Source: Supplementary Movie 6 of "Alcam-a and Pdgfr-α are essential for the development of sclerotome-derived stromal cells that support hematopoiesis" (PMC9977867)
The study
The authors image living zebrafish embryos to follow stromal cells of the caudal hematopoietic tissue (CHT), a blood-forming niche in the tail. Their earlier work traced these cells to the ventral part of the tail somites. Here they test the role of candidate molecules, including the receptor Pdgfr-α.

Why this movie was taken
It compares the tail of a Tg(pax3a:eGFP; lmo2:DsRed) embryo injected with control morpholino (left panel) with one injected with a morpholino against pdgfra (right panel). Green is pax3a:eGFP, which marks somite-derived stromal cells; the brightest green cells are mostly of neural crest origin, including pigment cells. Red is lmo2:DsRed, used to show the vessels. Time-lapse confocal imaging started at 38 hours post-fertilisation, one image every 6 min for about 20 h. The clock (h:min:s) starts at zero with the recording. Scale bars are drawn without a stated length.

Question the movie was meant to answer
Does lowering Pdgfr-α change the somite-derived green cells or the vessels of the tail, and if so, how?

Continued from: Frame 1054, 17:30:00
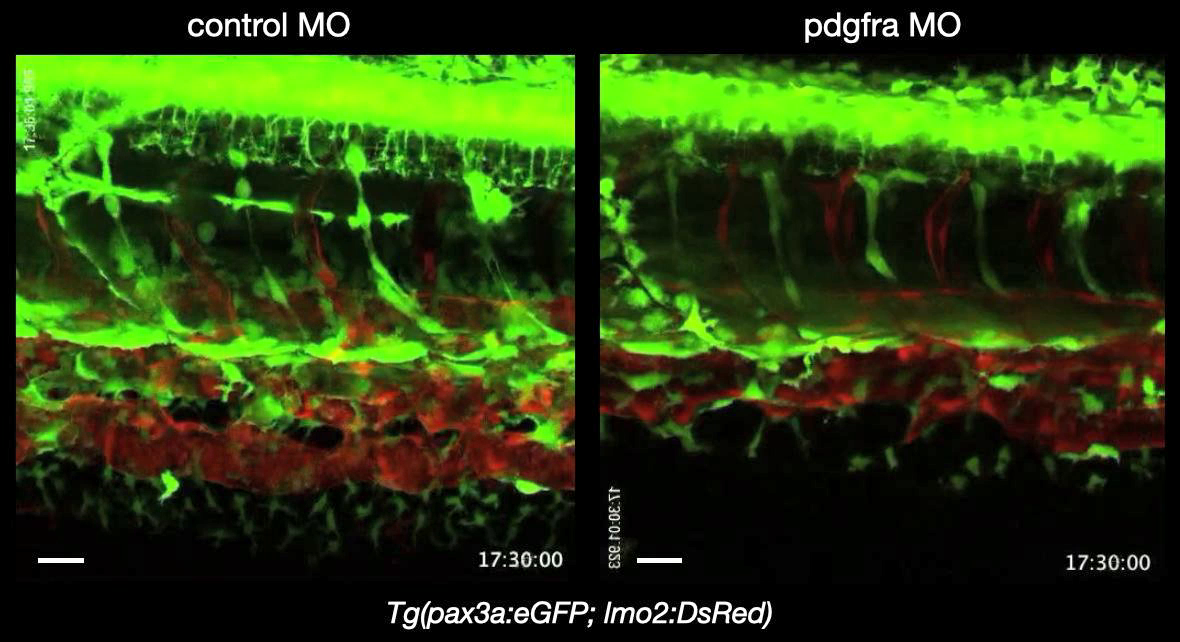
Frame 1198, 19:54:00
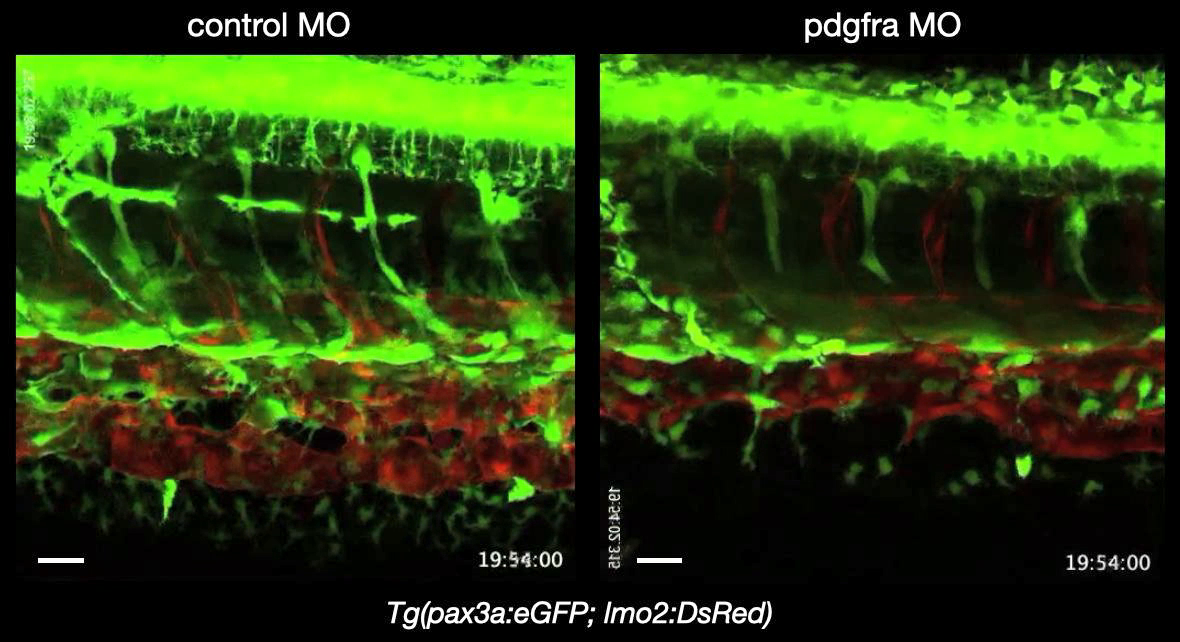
By about 58 hpf the morphant still lacks its stromal row and deep plexus, while its crest cells keep migrating. The bright cell on the ventral plexus border slides along it by about 18:42, pauses, and by 19:54 has dropped just below the vessels, so crest cells can enter this space when Pdgfr-α is lowered. A weakly positive cell still spans an open space between sprouts, and six to nine others lie below without forming a row.

In the control, the two largest avascular gaps round up again while smaller ones nearly close, so total open space does not recover. Fine pax3a:eGFP-positive processes still cross the gaps, probably as stromal tethers. A crest cell between the somites rounds and divides at about 17:54, its two daughters lengthening in line by 18:42; a weakly positive round cell in the same region divides at about 17:36. One cell below the vein stretches deeper into the fin fold; the stroma persists.

Twenty hours without full recovery suggest that somite-derived stroma needs Pdgfr-α more than crest does, in line with pdgfra mutants, whose sclerotome-derived cells migrate poorly and form fewer fin mesenchymal cells (PMC12425304). One embryo pair cannot show whether the vessel defect is secondary: severe pdgfra mutants also lack circulation because of heart defects (PMC5374395), and morpholino toxicity is not excluded.

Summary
In the zebrafish CHT, somite-derived stroma settles among a venous plexus that later lodges blood stem cells. At 38 hpf (00:00), the control already has stromal cells in a deep, gap-bearing plexus and a branched row in the ventral fin fold. The morphant has few such cells and a shallow plexus ending in sprouts, so the initial divergence precedes the movie.

Over the next 20 h the control stroma largely holds its place. Its plexus gaps roughly double in area by about 05:00, then shrink to about half that peak by 17:30 without recovering; from about 12:00 fine pax3a:eGFP-positive processes cross them. Bright, mostly crest-derived cells move along vessels, and some reach the fin fold between 07:30 and 10:00.

Morphant crest cells also migrate and divide: one crosses the plexus by about 06:15, two divide between the somites (07:36 and 10:54), and another lies just below the vessels at 19:54. A vessel loop forms around a gap, widest after 09:00, until a bright cell enters and fills it from about 10:40. Isolated weakly positive cells below the vessels rise from one or two to about six by 07:30 and six to nine at the end, one by division near 10:54, but neither the fin-fold row nor a deep plexus appears.

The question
Partly answered. The pdgfra morphant has far fewer moderately pax3a:eGFP-positive cells in and below the plexus, and a shallower, sprouting plexus with few enclosed gaps. Counted the same way, isolated weak cells below the vessels number about six in the morphant and 20 to 25 in the control at 07:30. The differences are clear at 00:00 and remain at 19:54, making simple delay unlikely, although slight late recovery occurs. Continued crest migration and division argue against a general block to movement or proliferation, although morphant crest also looks sparser and one stream frays from about 05:00.

The movie does not show whether stromal cells fail to arise, leave the somite, migrate or survive, because the defect exists at the start. Other work favours migration: in pdgfra mutants, sclerotome-derived cells migrate poorly, and the receptor acts within those cells (PMC12425304). Nor does the movie show whether stromal loss causes the vessel defect. Severe pdgfra mutants lack circulation because of heart defects (PMC5374395), which could also affect the plexus. One embryo pair without rescue cannot exclude morpholino toxicity.

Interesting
1. Control crest cells pause and flatten along the ventral vein border before some enter the fin fold (03:36–10:00). The vessel margin may be a staging path for pigment precursors. The behaviour is clear, but vessel guidance is a guess. Track labelled crest cells after ablating the vein locally.

2. Morphant pax3a:eGFP-positive cells repeatedly lie at vessel edges. One moves round the rim of the growing gap (05:06–07:30) and leaves, the loop stays open without it, and a brighter cell then fills the space. Single cells may shape vessels locally. I am confident of the contacts and their order, but not of their function. Laser-ablate individual cells and follow the loop and sprouts, or transplant wild-type somite cells into morphants.

3. Bright, elongated profiles lie along the control's horizontal midline of the somites throughout, but the morphant shows only a faint line, mainly at 00:00. These may be crest cells or glia along the lateral line nerve, so crest might be partly affected too. I am fairly sure of the difference, but imaging depth could explain it. Count crest and glial markers in many pdgfra mutants and siblings.

